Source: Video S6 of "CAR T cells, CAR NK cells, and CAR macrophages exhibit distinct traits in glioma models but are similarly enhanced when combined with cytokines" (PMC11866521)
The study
The authors electroporate mRNA for an NKG2D-based chimeric antigen receptor (CAR) into T cells, natural killer (NK) cells or macrophages, and compare how each behaves with glioma cells in culture and in mice.

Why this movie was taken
It is one of a set of live co-cultures comparing mock-transfected, control-receptor and full-CAR NK cells, plus tumor cells alone. This one is the control receptor, CARΔ(CD3ζ): it keeps the NKG2D tumor-binding domain but lacks the intracellular CD3ζ signaling domain. Mouse GL-261 glioma cells express tdTomato (red) and were seeded first. Mouse NK cells, isolated from spleen and expanded with IL-15, carry ZsGreen mRNA (green) as well as the control receptor mRNA; they were added at two per tumor cell. Single panel, fluorescence live-cell imaging in a 96-well plate, one picture every 10 min; the printed clock runs from 00:20 h to 34:10 h. Scale bar 100 µm.

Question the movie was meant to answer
How do the tumor cells and NK cells behave together over time when the receptor lacks its CD3ζ signaling domain, and does the area covered by tumor cells change?

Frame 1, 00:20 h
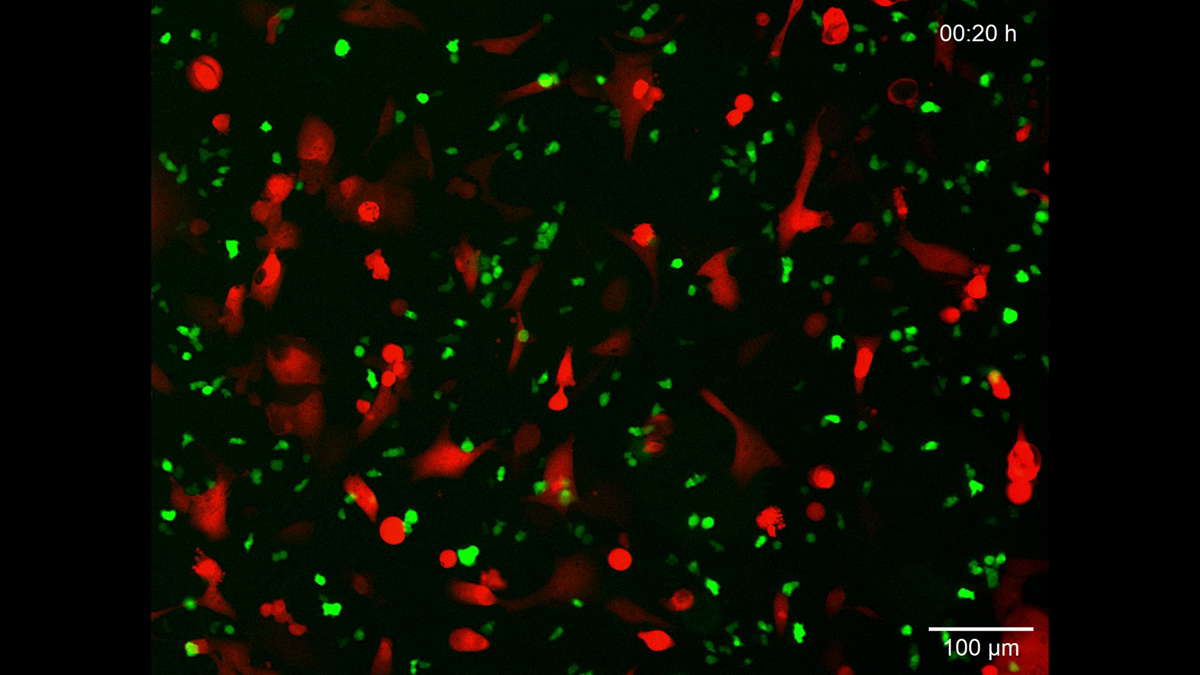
Mouse NK cells have just been placed among adherent GL-261 glioma cells, and the co-culture is still in its search phase. NK cells crawl, touch targets and weigh activating against inhibitory signals; enough activation drives release of perforin and granzymes at the contact. NKG2D recognises stress ligands such as RAE-1, which other work reports on GL-261. Here the added NKG2D receptor can bind but lacks the CD3ζ tail, so the movie asks what binding achieves without that signal. The NK cells should still have their own NKG2D, signalling through DAP10/DAP12, and other receptors, so some killing remains possible.

At 20 min, many tumor cells are spread and spindle-shaped or polygonal, with gaps left to grow into, and tdTomato varies widely between them. Others are round, lobed or blebbed, some with no NK cell beside them; this early, they are more probably dividing, poorly attached or already stressed than victims of NK attack. The NK cells, about 10 µm across, are mostly dispersed as single cells or small groups, many irregular in outline as in motile lymphocytes. Their uneven ZsGreen probably reflects uneven mRNA uptake or translation. A few abut or overlie tumor cells, but one frame cannot separate stable binding from chance contact.

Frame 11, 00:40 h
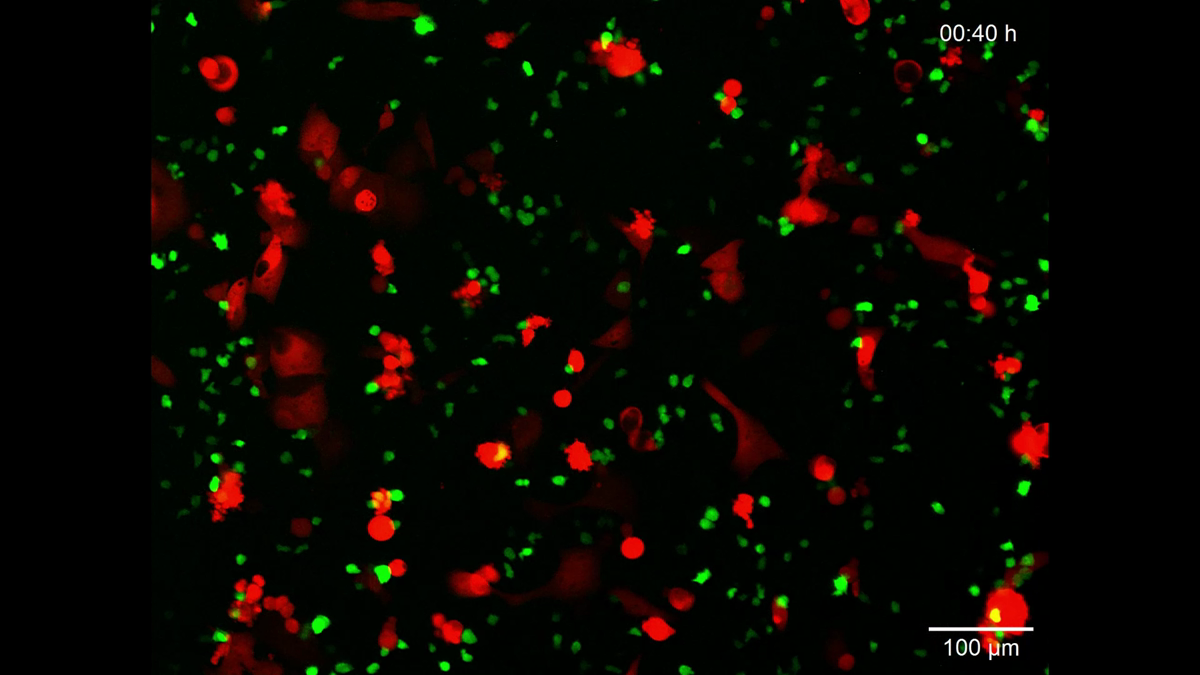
The NK cells have moved from searching to what looks like attack. Several spread glioma cells with NK cells on or beside them retract their processes, round up and bleb within 10-20 min. One stellate cell carrying an NK cell has collapsed around the contact by 00:30; an elongated neighbour contracts first, then blebs by 00:40 with NK cells attached. Large flat cells and a long-tailed cell without obvious NK contact stay spread, which argues against a culture-wide shock.

This speed and contact dependence fit perforin-granzyme killing: perforin probably lets in calcium and granzymes, and actomyosin contraction drives the blebbing. The collapsed cells keep bright tdTomato, so most have probably not yet leaked their cytosol, and death is not proven. Lost area is so far mainly lost spreading. Without CD3ζ, the signal probably comes from native NK receptors, or from the added receptor pairing with DAP10 if its design allows.

Since collapse takes minutes, some cells already blebbed at 00:20 may have been early NK targets after all.

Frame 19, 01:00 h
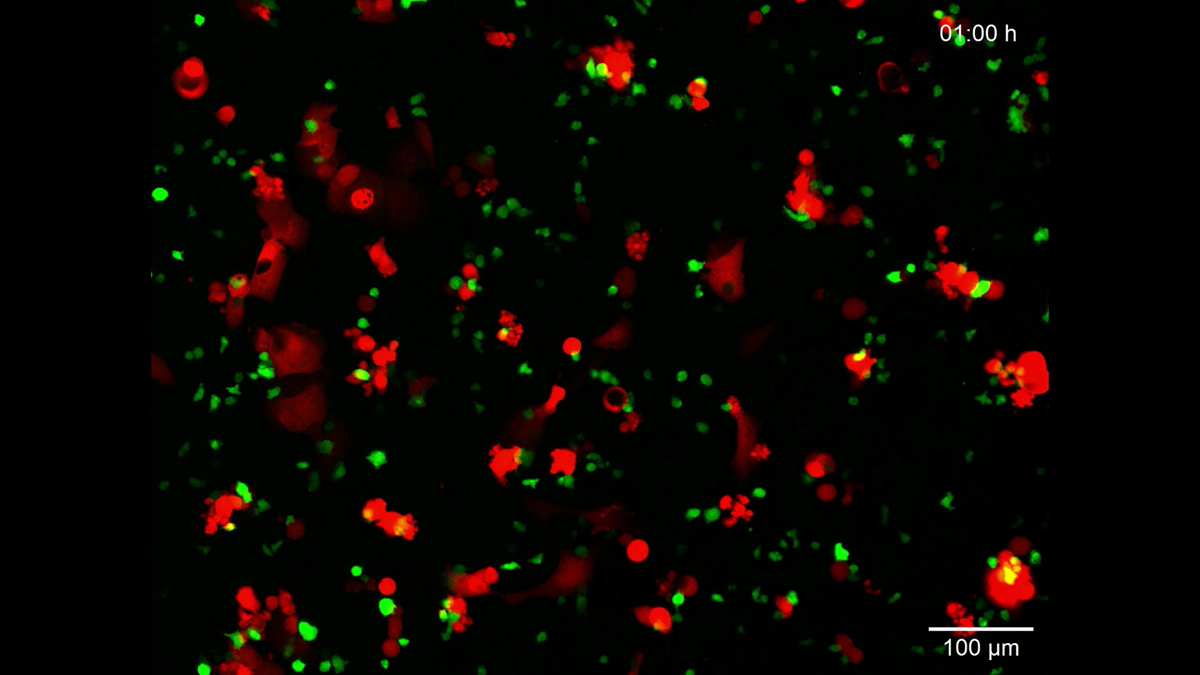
NK attack is spreading to new targets while cells already hit break down further. One elongated glioma cell keeps its shape for at least 10 min with an NK cell on it, then collapses by 01:00 into a compact, blebbed body with that contact apparently maintained. The lag varies between cells, plausibly reflecting synapse maturation, granule delivery and target resistance. The long-tailed cell cited earlier as spared now retracts: blebs appear along one side by 00:50, and by 01:00 its tail has shortened, with an NK cell near the tip. Its earlier survival therefore probably meant only that it had not yet been engaged.

Several NK cells now overlie the large rounded cell near the scale bar, where repeated hits could add up. Another lobed cell separates into rounded fragments, which favors apoptosis over reversible rounding, though tdTomato remains bright. The paired large flat cells stay spread despite nearby NK cells, so proximity alone is not enough. Losing CD3ζ clearly does not prevent attack, but its contribution needs the other conditions.

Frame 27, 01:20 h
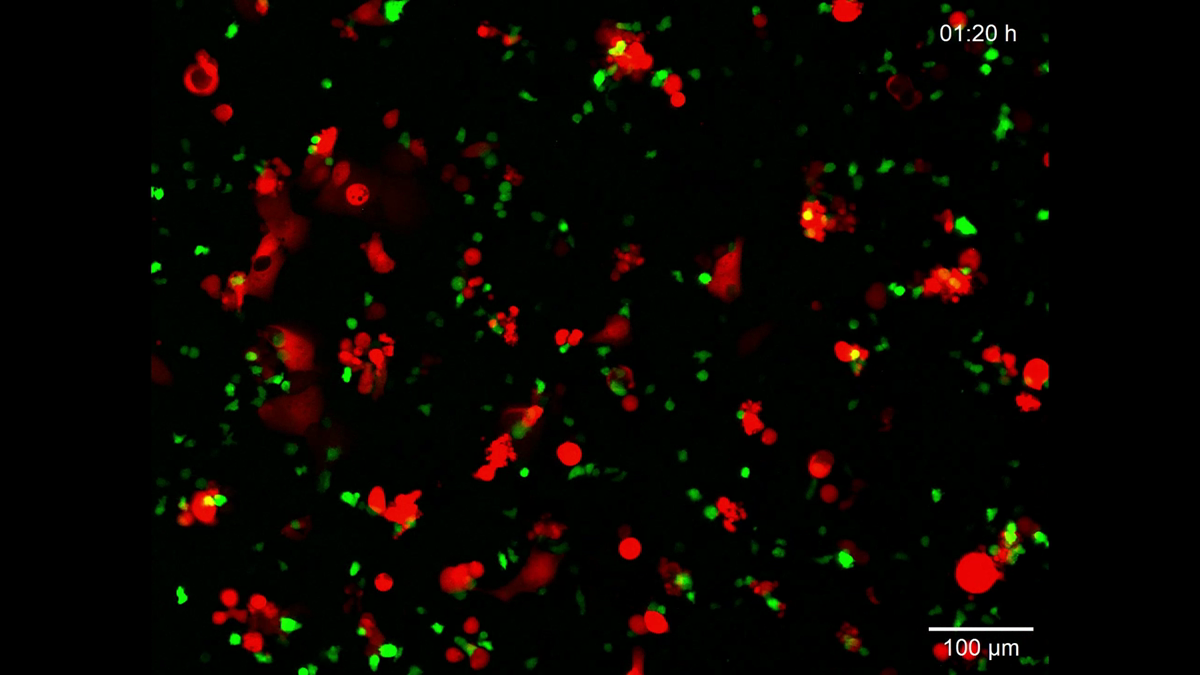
NK attack continues to convert spread cells into rounded ones, and some hit cells now move from blebbing to swelling. The spindle cell that had blebs on one side and an NK cell at its tip still holds its body at 01:10, then collapses into compact, blebbed bodies by 01:20. At upper left, another spread cell contracts under its NK contacts by 01:10. One of the paired flat cells, resistant until now, narrows with an NK cell over it while its partner stays spread, again pointing to local engagement.

By 01:10 the large target near the scale bar has become a smooth sphere beside NK-covered fragments. A lobed cell mid-field becomes similarly smooth between 01:10 and 01:20. Smooth ballooning probably means the membrane is detaching from the cortex as water enters, as in late or lytic death, though simple rounding is possible. The spheres keep bright tdTomato, so any membrane damage has not yet emptied the cytosol. Tumor area is therefore shrinking before the cells' fluorescence is lost.

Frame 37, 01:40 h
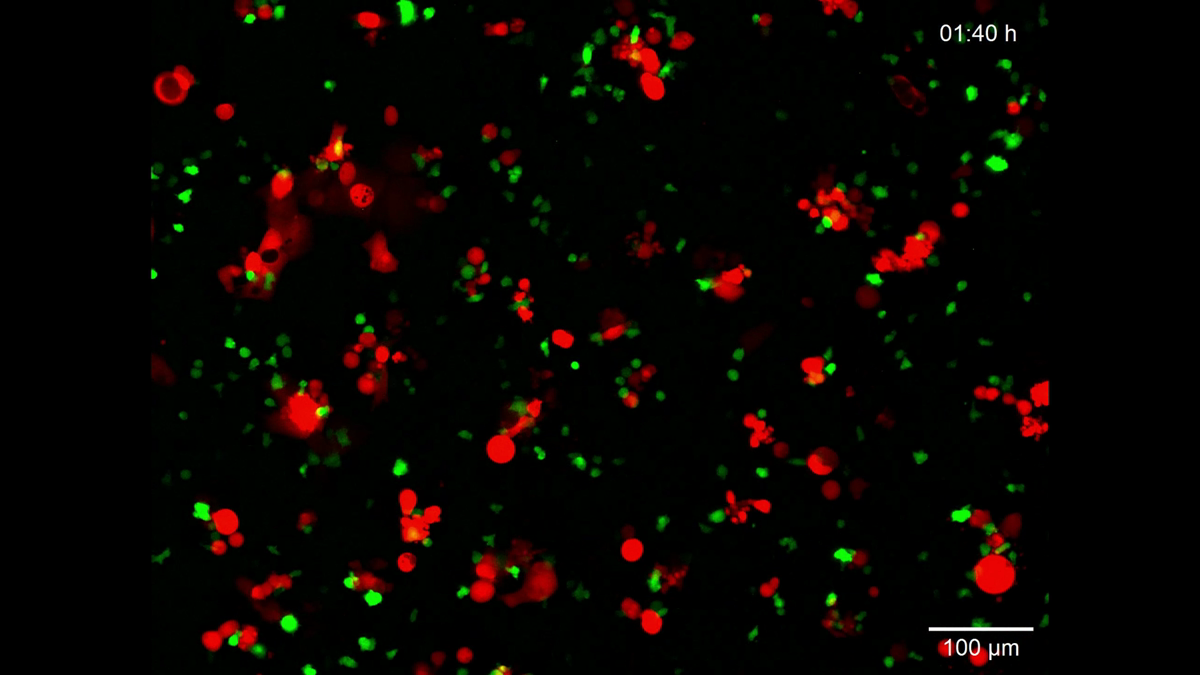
NK attack now reaches most of the remaining well-spread glioma cells, including targets that had held out. One of the flat pair finally gives way: the already engaged cell collapses by 01:30 into a bright, compact body lying against its partner. The partner narrows by 01:40 with NK cells attached, but it keeps a broad, flat skirt and has not rounded up. A triangular cell with an NK cell at its edge contracts and blebs by 01:30, and a tailed cell low in the field retracts. Resistance in the collapsed cells was therefore mostly a delay, probably set by when an effective synapse formed; the partner is still holding on.

At lower left, an NK-covered cell rounds into a smooth body by 01:40, with its brightest NK cell now beside it. That NK cell may be detaching, but reuse on another target is unproven. A free sphere mid-field is no longer where it was; lysis or drift could explain that. The dim upper-left sheet persists, so some tumor area survives.

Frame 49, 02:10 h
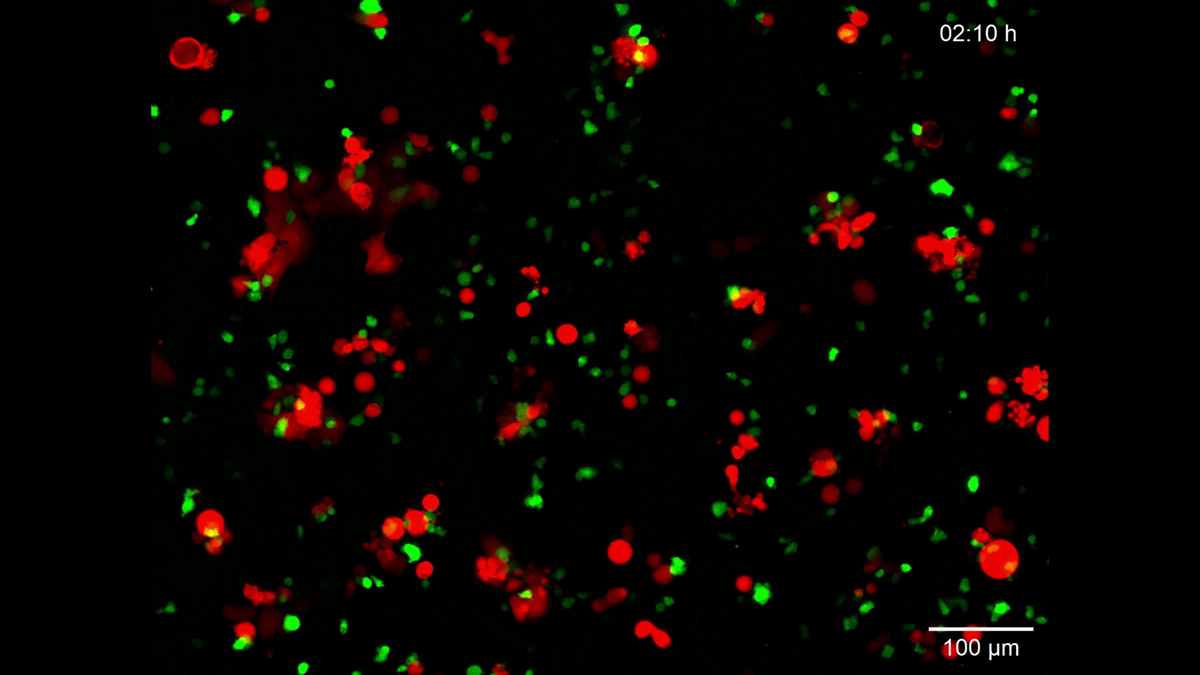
NK attack is now mostly finishing targets already hit, since few well-spread glioma cells are left. In the lower middle, a tumor cell that was still smooth and broad pulls in by 02:10 to a compact, lumpy body with an NK cell on it. At the right edge, another breaks into a rosette of blebs. The lobed clump at lower left separates into smooth spheres with NK cells alongside, probably the same bleb-to-swelling sequence.

A bright sphere mid-field is present at 01:50 and gone by 02:00, while its NK-covered neighbour stays put. Membrane rupture and tdTomato loss would explain this, as would detachment. The large sphere near the scale bar persists, so swollen cells can hold their cytosol for tens of minutes.

I suggested the lower-left NK cell was detaching; a bright NK cell overlaps that target from 01:50, so contact was regained or never lost. The dim upper-left sheet and an adjacent cell remain spread, so killing is incomplete.

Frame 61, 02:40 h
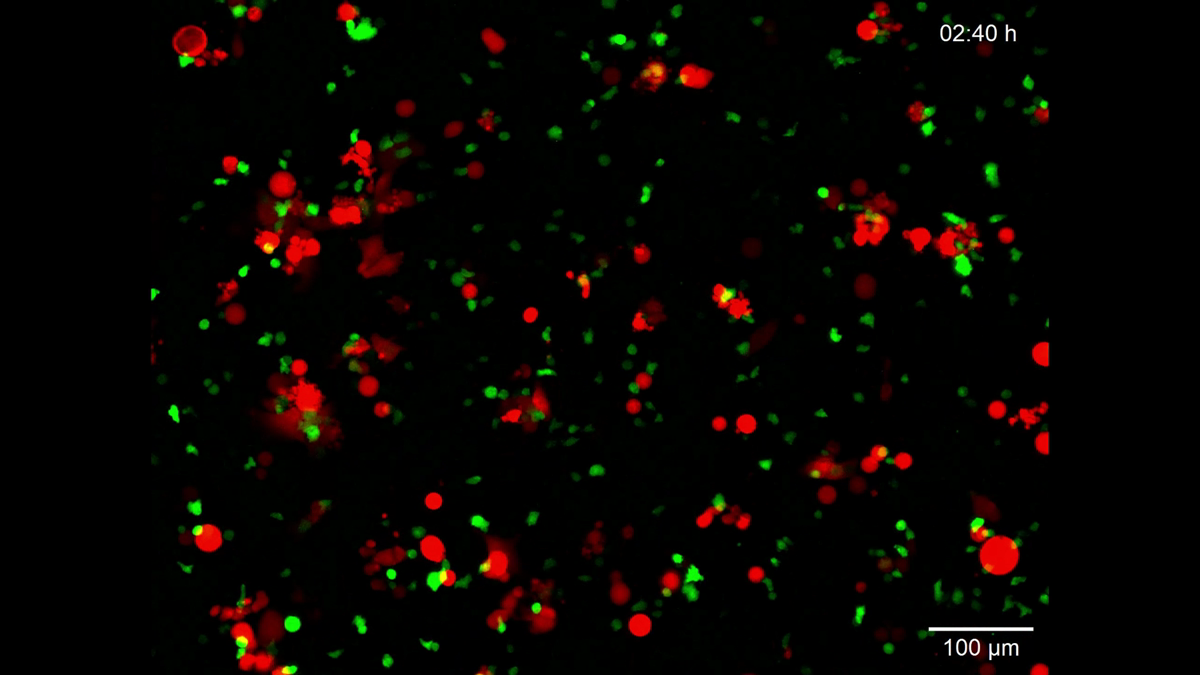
NK attack has now reached the main refuge, the dim upper-left sheet, which fails piece by piece and so is probably several cells. Its right-hand part has already drawn into thin arms by 02:20 with NK cells beside it. The middle part contracts and blebs at 02:20-02:30, and the left part breaks into bright lobes under its NK contacts by 02:40, though some dim, flat material still lies beneath. The slower response again suggests late or weak engagement rather than full resistance. The neighbouring polygonal cell and a dim spindle cell near mid-field remain spread, the latter despite an NK cell close by.

Cells hit earlier keep progressing. The right-edge rosette of blebs appears to give way to a smooth sphere by 02:30, supporting the bleb-to-swelling sequence, although the beaded fragments beside it do not swell, so outcomes differ. At lower left, the NK-covered cell becomes a smooth sphere with an NK cell still at its rim.

A bright mid-field sphere persists through 02:20 and is gone by 02:30 while a smaller neighbour remains, consistent with sudden lysis or detachment. Tumor area is probably now falling through loss of cells or cytosol as well as rounding.

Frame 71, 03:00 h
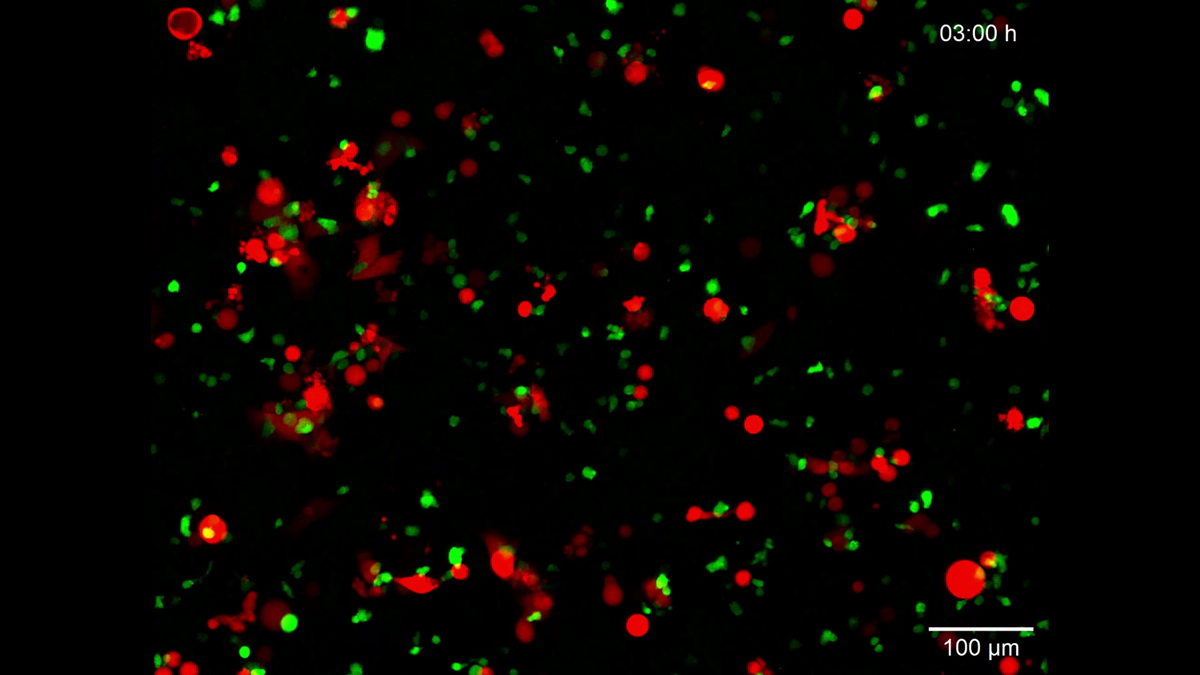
NK attack has moved into a slow clean-up phase, with few fresh targets left and more hit cells passing from blebbing to swelling. One broad glioma cell right of mid-field stays spread under its NK contacts until 02:50, then breaks into a row of lobes by 03:00. A dim cell above the large sphere retracts and becomes lobed over the same period. Blebbed cells at the top and near mid-field become smoother and rounder, as expected if their membranes now let in water. At the right edge, a sphere disappears by 02:50 while the beaded fragments beside it persist, consistent with lysis or detachment.

Rounding may not always mean death: a bright oval cell at lower left appears to lengthen by 02:50 and become a tapered spindle by 03:00. If it is the same cell, it may be alive and re-spreading. The dim mid-field spindle also keeps its shape with an NK cell overlapping it for at least 10 min, so contact there has not yet produced visible collapse.

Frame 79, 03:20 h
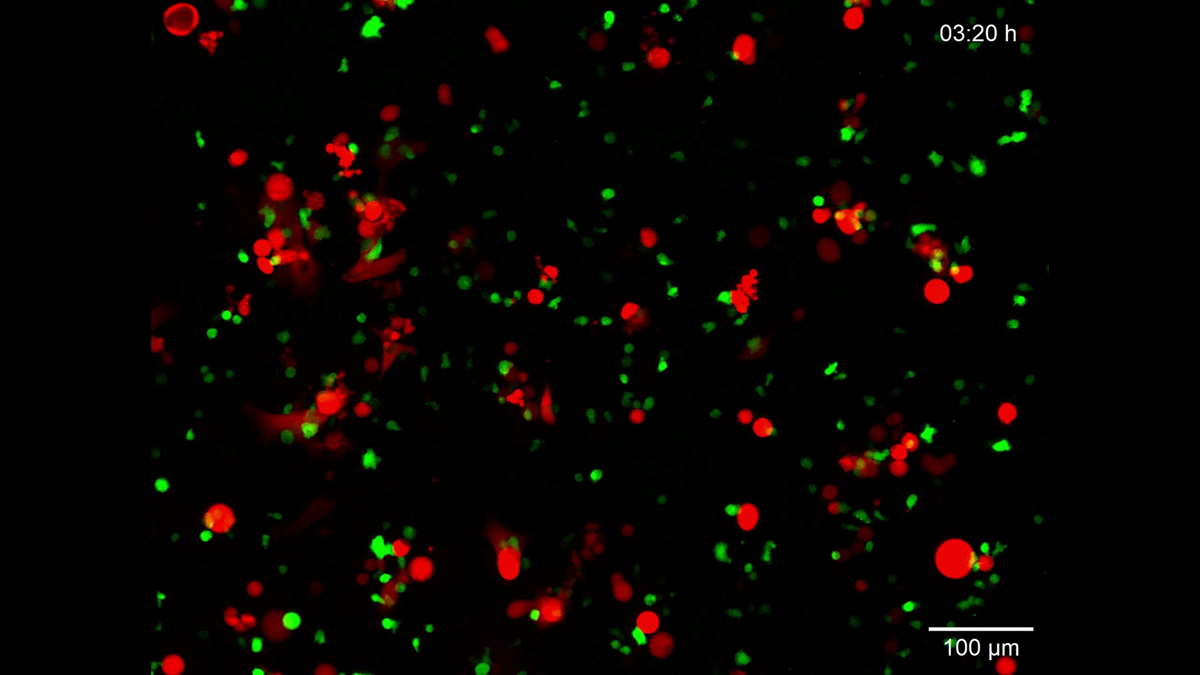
NK attack is now wearing down the last holdouts. The dim mid-field spindle, which kept its shape under an NK cell through 03:10, shortens by 03:20, so contact may again have come well before visible contraction. The polygonal survivor beside the upper-left sheet also narrows to a tapered strip with an NK cell against it, though neither cell is proven dead.

The possible re-spreading at lower left did not last: where the tapered cell lay, a smooth round body is present by 03:10, so it was probably brief shape change rather than recovery.

Hit cells still diverge. Right of mid-field, an NK-associated rounded cell breaks into a ragged chain of blebs, as in apoptosis, while a blebbed cell at the right edge smooths into a sphere. The right-edge fragments and their neighbouring sphere shift position together with NK cells still attached, probably because they have lost adhesion. Detachment therefore remains a serious alternative to lysis when bodies vanish.

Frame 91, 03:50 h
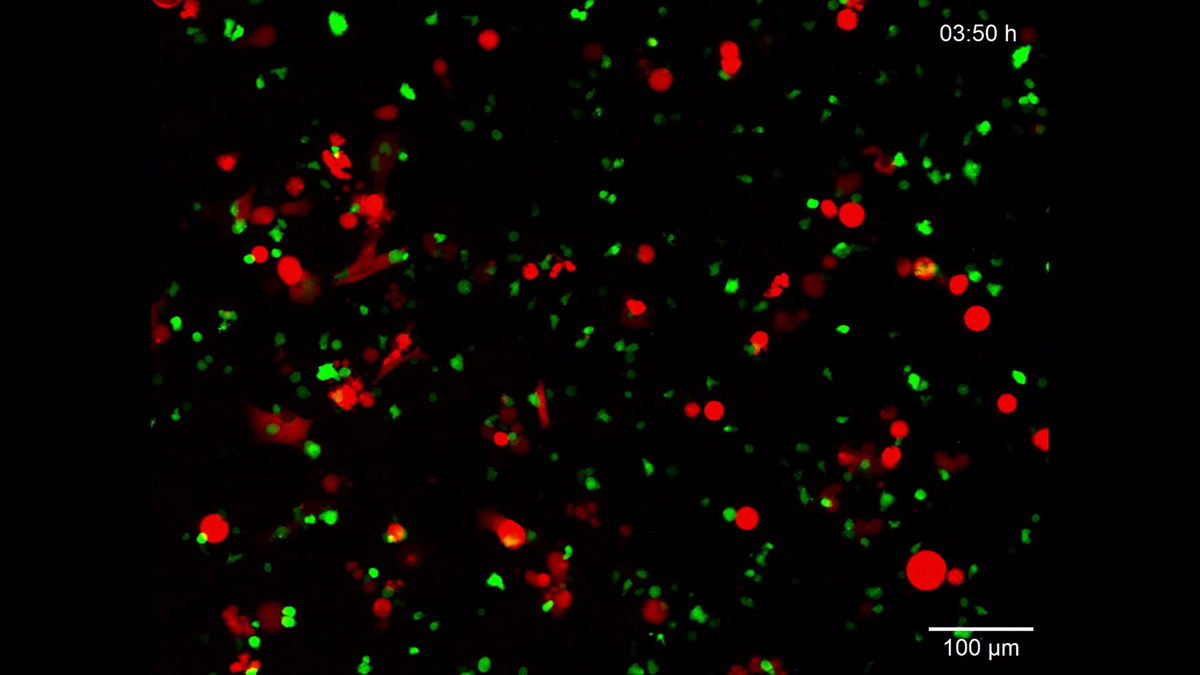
The attack continues mainly as breakdown of glioma cells already hit, and some NK cells now appear to let go of their targets. NK cells touching the huge swollen cell near the scale bar are largely gone from its rim by 03:50, although it still holds its tdTomato. In other work, killers detach once a target is dying, so disengagement may come before rupture, but chance migration is possible.

The dim mid-field spindle loses its remaining processes by 03:30 and becomes a lobed body, consistent with delayed killing. The surviving lower cell of the flat pair, at lower left, draws out a long tail at 03:20-03:30 and pulls it in by 03:40, yet stays broad at 03:50 with an NK cell over it, so its cytoskeleton still works under contact. Above it, the old sheet shrinks to a remnant.

Right of mid-field, the blebbed chain splits by 03:30; one NK-associated piece rounds up while the other stays beaded. A lower-left sphere vanishes by 03:30, through lysis or detachment. Two narrow tapered cells remain elongated, so clearance is still incomplete.

